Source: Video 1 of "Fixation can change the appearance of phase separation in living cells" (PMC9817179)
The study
The authors image human cells expressing fluorescently tagged, intrinsically disordered proteins that can undergo phase separation, and compare the same cells before and after paraformaldehyde (PFA) fixation, to test how well fixation preserves the live distribution of the proteins.

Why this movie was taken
To follow one cell in real time as PFA acts, rather than only before and after. It is a U2OS cell transiently expressing the disordered region of FUS (amino acids 2-214) fused to EGFP and a nuclear localization sequence. Green is EGFP, so it shows where the fusion protein is. Single panel, fluorescence microscopy (confocal in the paper's general methods; whether this movie is a single plane or a projection is not stated). PFA is 4% unless otherwise noted. The printed clock runs from -51 s to 307 s; time zero is presumably PFA addition. The file holds about 20 distinct images, so roughly 19 s apart (inferred). Scale bar 10 µm.

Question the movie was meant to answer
Does the distribution of the EGFP signal or the look of the cell change during PFA treatment, and if so, how and when?

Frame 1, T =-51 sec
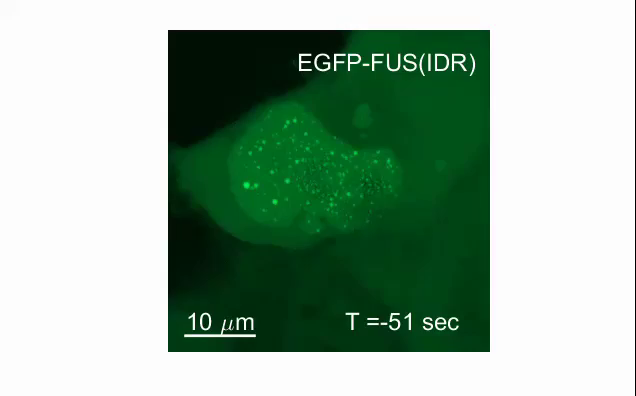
The FUS disordered region is held in the nucleus of this live U2OS cell as two coexisting populations: a diffuse pool and many small, concentrated puncta. The nuclear localization sequence drives import, so EGFP fusion protein fills the lobed nucleus above the level of the surrounding cytoplasm, although a clear cytoplasmic pool remains. From other work, this tyrosine-rich, low-complexity sequence makes many weak, short-lived contacts with itself. Above a threshold concentration, such contacts can let it condense into liquid-like droplets that exchange molecules with the diffuse pool.

Here most puncta are under a micrometre across, with a few larger ones toward one side of the nucleus. They are probably condensates, but a still image cannot show fusion or exchange. Two finely mottled, darker patches within the nucleus may be nucleoli that partly exclude the protein. Neighbouring cells carry a weaker signal, consistent with variable transient expression.

At -51 s, presumably before PFA, this is the live baseline. PFA will crosslink proteins, chiefly through amines such as lysine. If crosslinking is slow compared with molecules binding and leaving the puncta, the balance between pools could shift before it locks, so puncta might grow, multiply, shrink or dissolve; if it is fast, this pattern should persist.

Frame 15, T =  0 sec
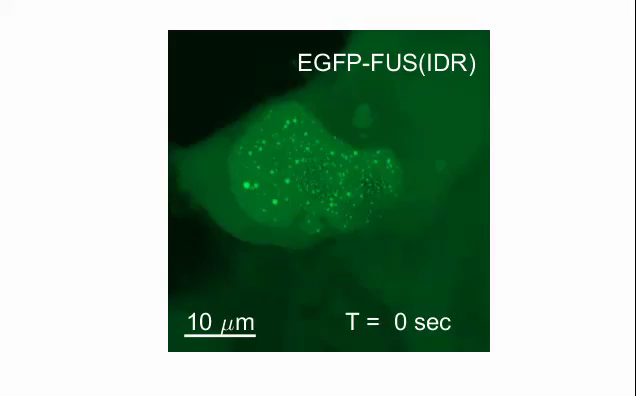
The FUS puncta and the diffuse nuclear pool look exactly as they did at -51 s, but this does not show that the live system is steady. The clock has passed -26 s and reached 0 s, yet every punctum, the nuclear outline, the mottled patches and the cytoplasm match down to the fine grain of the picture. A live nucleus imaged twice should show at least some jitter of its puncta and fresh noise. This is therefore most likely one captured image carried across the three clock readings, or real differences erased by the video coding.

What remains is a single live snapshot: a diffuse pool beside many small puncta. Whether these puncta move, fuse or exchange molecules with the diffuse pool before PFA cannot be read here. From other work, chromatin hinders droplets from meeting and coarsening in the nucleus (simulations of nucleoli, PMC8613291), so slow change would be expected, but that is not seen directly. If time zero is PFA addition, this snapshot is still the live reference. Without a moving baseline, ordinary drift or focus wander before PFA is unknown.

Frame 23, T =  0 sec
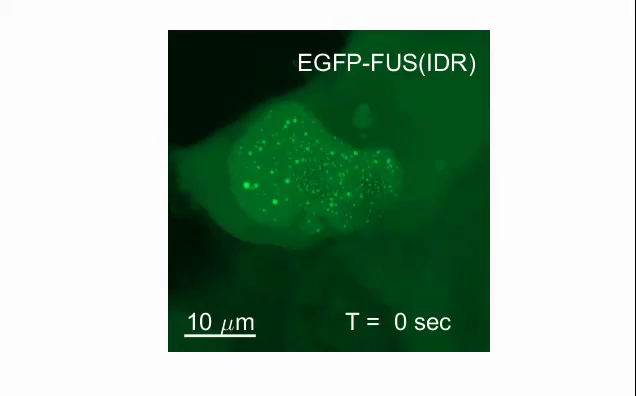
The FUS puncta and diffuse nuclear pool show no change here, and none should be read into it: the clock still says 0 s, so this is almost certainly the same captured moment held on screen rather than a new time point. Each punctum, the mottled dark patches and the cytoplasmic level match the previous frame, with only compression-level differences in the dim surroundings.

This frame therefore adds no evidence that the condensates resist PFA. If the fixative has just been added, it would still have to mix through the medium, cross the plasma membrane and react with proteins, so the pattern remains our live reference. The informative comparison begins when the clock advances.

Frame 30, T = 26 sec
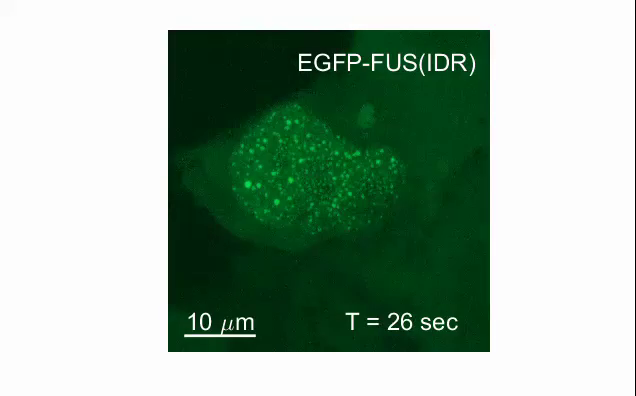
The FUS fusion protein has become far more punctate within 26 s of presumed PFA addition. Detectable puncta roughly double, from about 77 to 144, filling the previously smooth larger lobe out to the nuclear rim, while nearly all of the brightest earlier puncta persist close to their old places. Most new puncta are as distinct as typical live ones, so many would have been visible before had they been there in focus. Several smaller earlier puncta also gain signal, while the largest changes little. This looks like new condensates appearing, or tiny ones growing into view, rather than droplets fusing.

The timing implicates the fixative. PFA is probably trapping molecules in assemblies, or strengthening their association, faster than it immobilises the diffuse pool, so the pattern is remodelled before it can lock.

The dimmer nucleoplasm is weaker evidence of recruitment than it seems. It falls by about 12% on the displayed scale, but the puncta-free cytoplasm falls by about 24%. EGFP fluorescence drops sharply within a minute of 4% formaldehyde in other cells, attributed to reaction with the fluorophore (PMC6288139), so quenching probably contributes. Cell-free areas brighten at the same time, which would fit leakage or fixative background. The field also shifts by about 0.3 µm and the image becomes crisper, so refocusing could reveal some existing puncta and the amount transferred is uncertain.

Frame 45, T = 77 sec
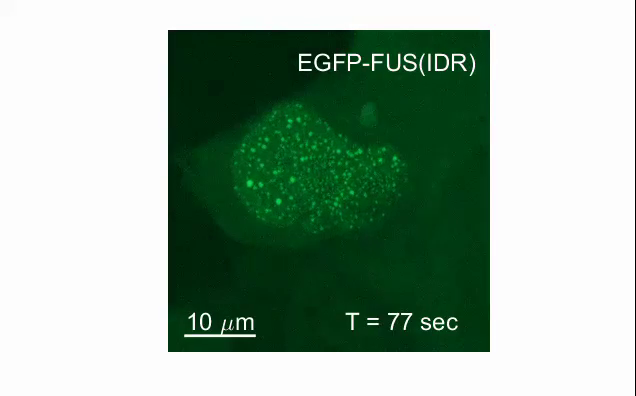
The FUS condensates largely keep the arrangement they reached by 26 s, so the rapid phase of remodelling falls mainly within the first sampling interval after presumed PFA addition. Most puncta can be matched one for one, including the largest ones, with no clear fusion or dissolution. They shift together by about 0.3 µm along with the nucleus, and a bright spot in the neighbouring cell moves the same way, so the stage or field is moving rather than individual droplets.

Slower change continues. The dark mottled patch between the lobes, about 8% below the larger lobe at 26 s, now reaches the same level and looks more finely granular. Small assemblies may still be forming there, though a small focus change could do the same. Crosslinks may be slowing exchange in the puncta, but fixed positions cannot prove it. Freely soluble protein in other cells stays mobile for more than 20 minutes in 4% formaldehyde (PMC6288139), so the diffuse pool here is probably not yet immobile.

The cytoplasm and neighbouring cells, which lack obvious puncta, dim only slightly further while cell-free areas brighten, so they stand out less. That favours quenching, leakage or rising background over condensation as the cause.

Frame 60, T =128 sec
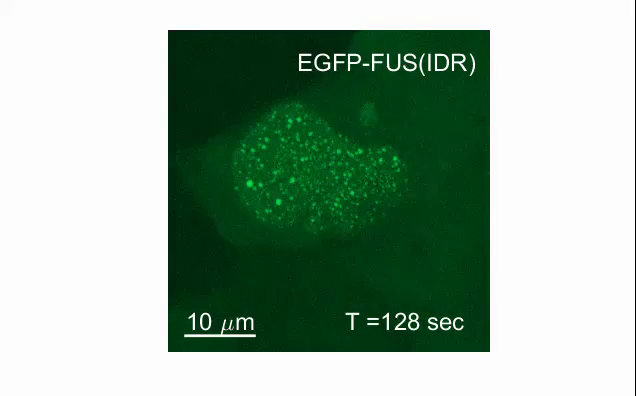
The FUS condensates have mostly settled, while the cell margin begins to move. The largest puncta in the bigger lobe and along the notch keep their places and approximate sizes, so there is little sign of fusion, coarsening or dissolution two minutes after presumed PFA addition. At 128 s puncta across the whole nucleus, large and small, stand out by about a quarter more than at 102 s, in a single step. A focus or image-quality change explains this better than a burst of recruitment, and it also makes the puncta between the lobes look more distinct. Some faint puncta near the lower nuclear rim fade in the same step.

The region between the lobes does keep gaining signal gently relative to the larger lobe, so slow assembly there remains possible. Puncta in these patches weaken my suggestion that they are nucleoli excluding the protein, unless the puncta lie above or below them.

The cytoplasm no longer dims, so the early loss of diffuse signal has largely stopped. Its free edge beside the larger lobe starts to bulge outward, by roughly half a micrometre. This is probably early swelling or blebbing, known from other cells in formaldehyde (PMC6288139), and shows that the cell is not yet mechanically fixed.

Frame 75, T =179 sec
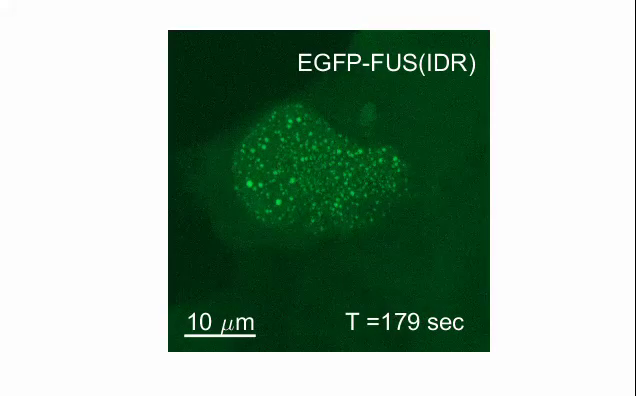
The FUS condensates stay in place: about nine in ten puncta, from the largest in the bigger lobe to the clusters along the notch, can be matched at each clock step from 128 to 179 s, with no visible fusion, splitting or coarsening. The fine puncta between the lobes also persist, so whatever brought them into view, whether assembly or a focus change, has not reversed.

Signal falls by a modest 5-8% in nucleoplasm, cytoplasm and neighbouring cells together, and the puncta become slightly less distinct. Further transfer into condensates should brighten or enlarge puncta as the diffuse pool falls, so a shared decline points instead to bleaching, quenching, slight defocus or display level, and to little net recruitment. The nucleus keeps its outline, so gross shrinkage is not concentrating the protein.

The cytoplasm's free edge beside the larger lobe keeps creeping outward, by about another half micrometre, so the cell periphery is still deforming while the nuclear pattern holds. Three minutes after presumed PFA addition the early-remodelled pattern is being retained. Crosslinks within puncta may contribute, but completed locking of the diffuse pool this soon would be unexpected, given the slow immobilisation of soluble protein by formaldehyde reported elsewhere.

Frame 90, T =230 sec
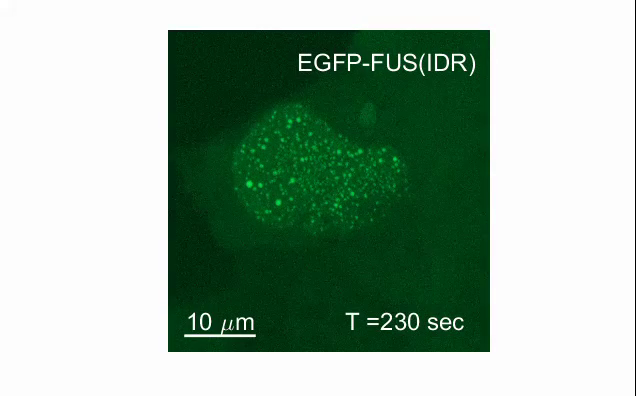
The FUS condensates hold their pattern from 179 to 230 s. The large puncta in the bigger lobe, the row along the notch and the fine puncta between the lobes stay in place at similar sizes, with no visible fusion, dissolution or new wave of assembly. With the nuclear outline also steady, remodelling inside the nucleus appears essentially finished, and net transfer from the diffuse pool is now too small to see.

The diffuse signal does not keep falling. Cytoplasm, nucleoplasm, neighbouring cells and cell-free areas all rise by a few percent together, so this is a background, focus or display drift rather than protein returning, and steady bleaching is a weaker explanation for the late phase. The cytoplasm's edge beside the larger lobe continues to bulge away from the nucleus, with no matching change in the puncta. Swelling of the cell periphery is therefore not visibly dragging or dissolving the condensates.

A plateau is what crosslinking of both pools would produce, but a new steady state with molecules still exchanging would look the same. Either way, the cell has not returned to its smoother, pre-PFA distribution.

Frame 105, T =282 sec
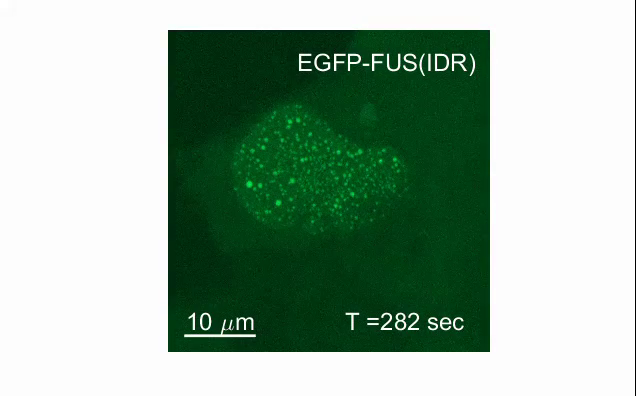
The FUS condensates show no clear redistribution between 230 and 282 s. The largest puncta in the bigger lobe, the row along the notch and the fine puncta between the lobes keep their places and approximate sizes, and their number and contrast hold within a few percent. Small variations in faint puncta at the nuclear rim are within what focus and video compression produce.

Tiny puncta persisting beside much larger ones is informative. In a freely exchanging liquid system, large droplets tend to grow at the expense of small ones, and no such ripening is visible here. This is consistent with crosslinks slowing exchange, but chromatin can also slow coarsening in live nuclei (modelled for nucleoli, PMC8613291), and a minute is short.

The cytoplasmic margin beside the larger lobe still advances slightly, so the plateau belongs to the nuclear pattern and not yet to the whole cell. Nearly five minutes after presumed PFA addition, the nucleus retains the more punctate pattern that appeared early, not the one in the live snapshot.

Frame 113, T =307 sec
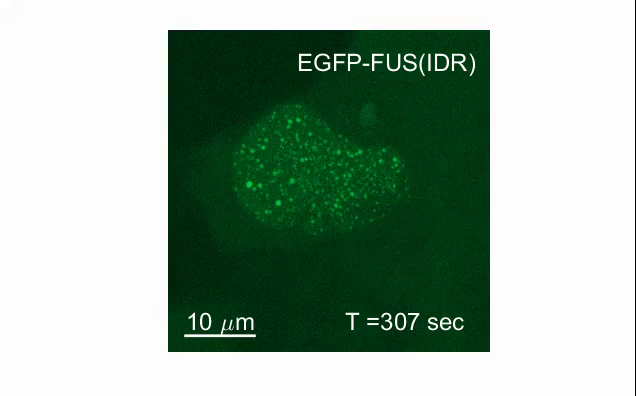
The FUS condensates end the movie in the plateau they reached earlier. From 282 to 307 s the largest puncta, the row along the notch and the fine puncta between the lobes all stay in place, with no fusion, dissolution or growth. Nucleus, cytoplasm, neighbouring cells and cell-free areas all dim by about 10% in one step, which points to illumination, focus or display rather than release of protein from condensates. The cytoplasm's free edge beside the larger lobe now lies about 1-3 µm beyond its live position.

Overall, the nucleus became more punctate by 26 s, then changed little, while the cell margin swelled slowly. That order fits PFA shifting the balance toward condensates early and crosslinks then stabilising them. The FUS low-complexity region is very poor in lysine, so crosslinks probably run largely through EGFP, the localization signal and neighbouring proteins.

Three limits remain: the pre-PFA readings show one unchanging image, so there is no moving baseline; focus may have changed at the early step; and locking is inferred from stillness. Repeated live frames, a mock medium addition, z-stacks and photobleaching recovery would test these.

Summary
The nuclear localization sequence concentrates the EGFP-tagged FUS disordered region in the nucleus, where a diffuse pool coexists with puncta. These are probably condensates held by weak, reversible contacts. The -51, -26 and 0 s readings show what is in effect one unchanging image, so the live state is a single snapshot and its steadiness is untested. By 26 s after presumed PFA addition, detectable puncta roughly double, filling the larger lobe up to the nuclear rim, while the largest earlier puncta persist. The nucleoplasm dims, but the puncta-free cytoplasm and neighbouring cells dim at least as much and cell-free areas brighten. By 77 s the new pattern is largely established, and the dark, mottled patch between the lobes has filled to the level of its surroundings. A sharper view at 128 s affects the whole nucleus and is probably focus or image quality. From then to 307 s the puncta keep their places with no visible fusion, ripening or dissolution, apart from small field-wide intensity shifts. Meanwhile the cytoplasm's free edge beside the larger lobe bulges outward by about 1-3 µm, from about two minutes on. The likely mechanism is that PFA captures molecules in assemblies faster than it immobilises the diffuse pool. Locking is inferred from stillness. Soluble protein in other cells remains mobile for over 20 minutes in 4% formaldehyde (PMC6288139), so the diffuse pool may still be moving at the end.

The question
Yes, the distribution changes. The nuclear signal becomes more punctate and less diffuse, mostly between 0 and 26 s, with finer change to about 128 s and then a plateau. The nuclear outline changes little, but the cytoplasm becomes much fainter by 26 s and one cell margin later swells outward. Comparing 0 s with 26 s shows the main change, and 128, 230 and 307 s show persistence of the puncta and growth of the bulge. The movie answers clearly that the image changes and when, to within its sampling of about 26 s, but only partly how. It shows one cell, without an informative live time series, a mock addition or a z-stack, so a focus shift could reveal some existing puncta, and quenching or leakage could explain much of the diffuse loss.

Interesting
1. New puncta appear among surviving old ones, many as distinct as the live ones, and several smaller old puncta gain signal while the largest changes little. The dark patch between the lobes also fills in gradually after 26 s. PFA may trigger nucleation, or enlarge clusters previously too small to see. I am moderately sure of the pattern and unsure of the cause. Fast z-stacks through PFA addition, with single-particle tracking, would test it.

2. The cytoplasm and neighbouring cells dim without obvious puncta by 26 s, while cell-free areas become brighter, about doubling on the displayed scale. In other cells, 4% formaldehyde cut cytosolic EGFP fluorescence to about 30% within a minute, attributed to reaction with the fluorophore, and protein was later lost through blebs (PMC6288139). Quenching plus leakage or PFA-related background could therefore explain this, though display scaling is possible. The dimming is clear, the cause uncertain. EGFP alone, a membrane-impermeant dye and raw intensities in cells and medium would separate these.

3. The cytoplasmic margin keeps moving outward after the nuclear pattern has settled, against the direction of the small field drift. This is probably fixation-induced swelling or a broad bleb, so the nucleus can look fixed while the cell edge is still changing. I am fairly confident of the movement and less sure of its cause, because compression blurs the dim edge. A membrane dye and a mock addition would test it.

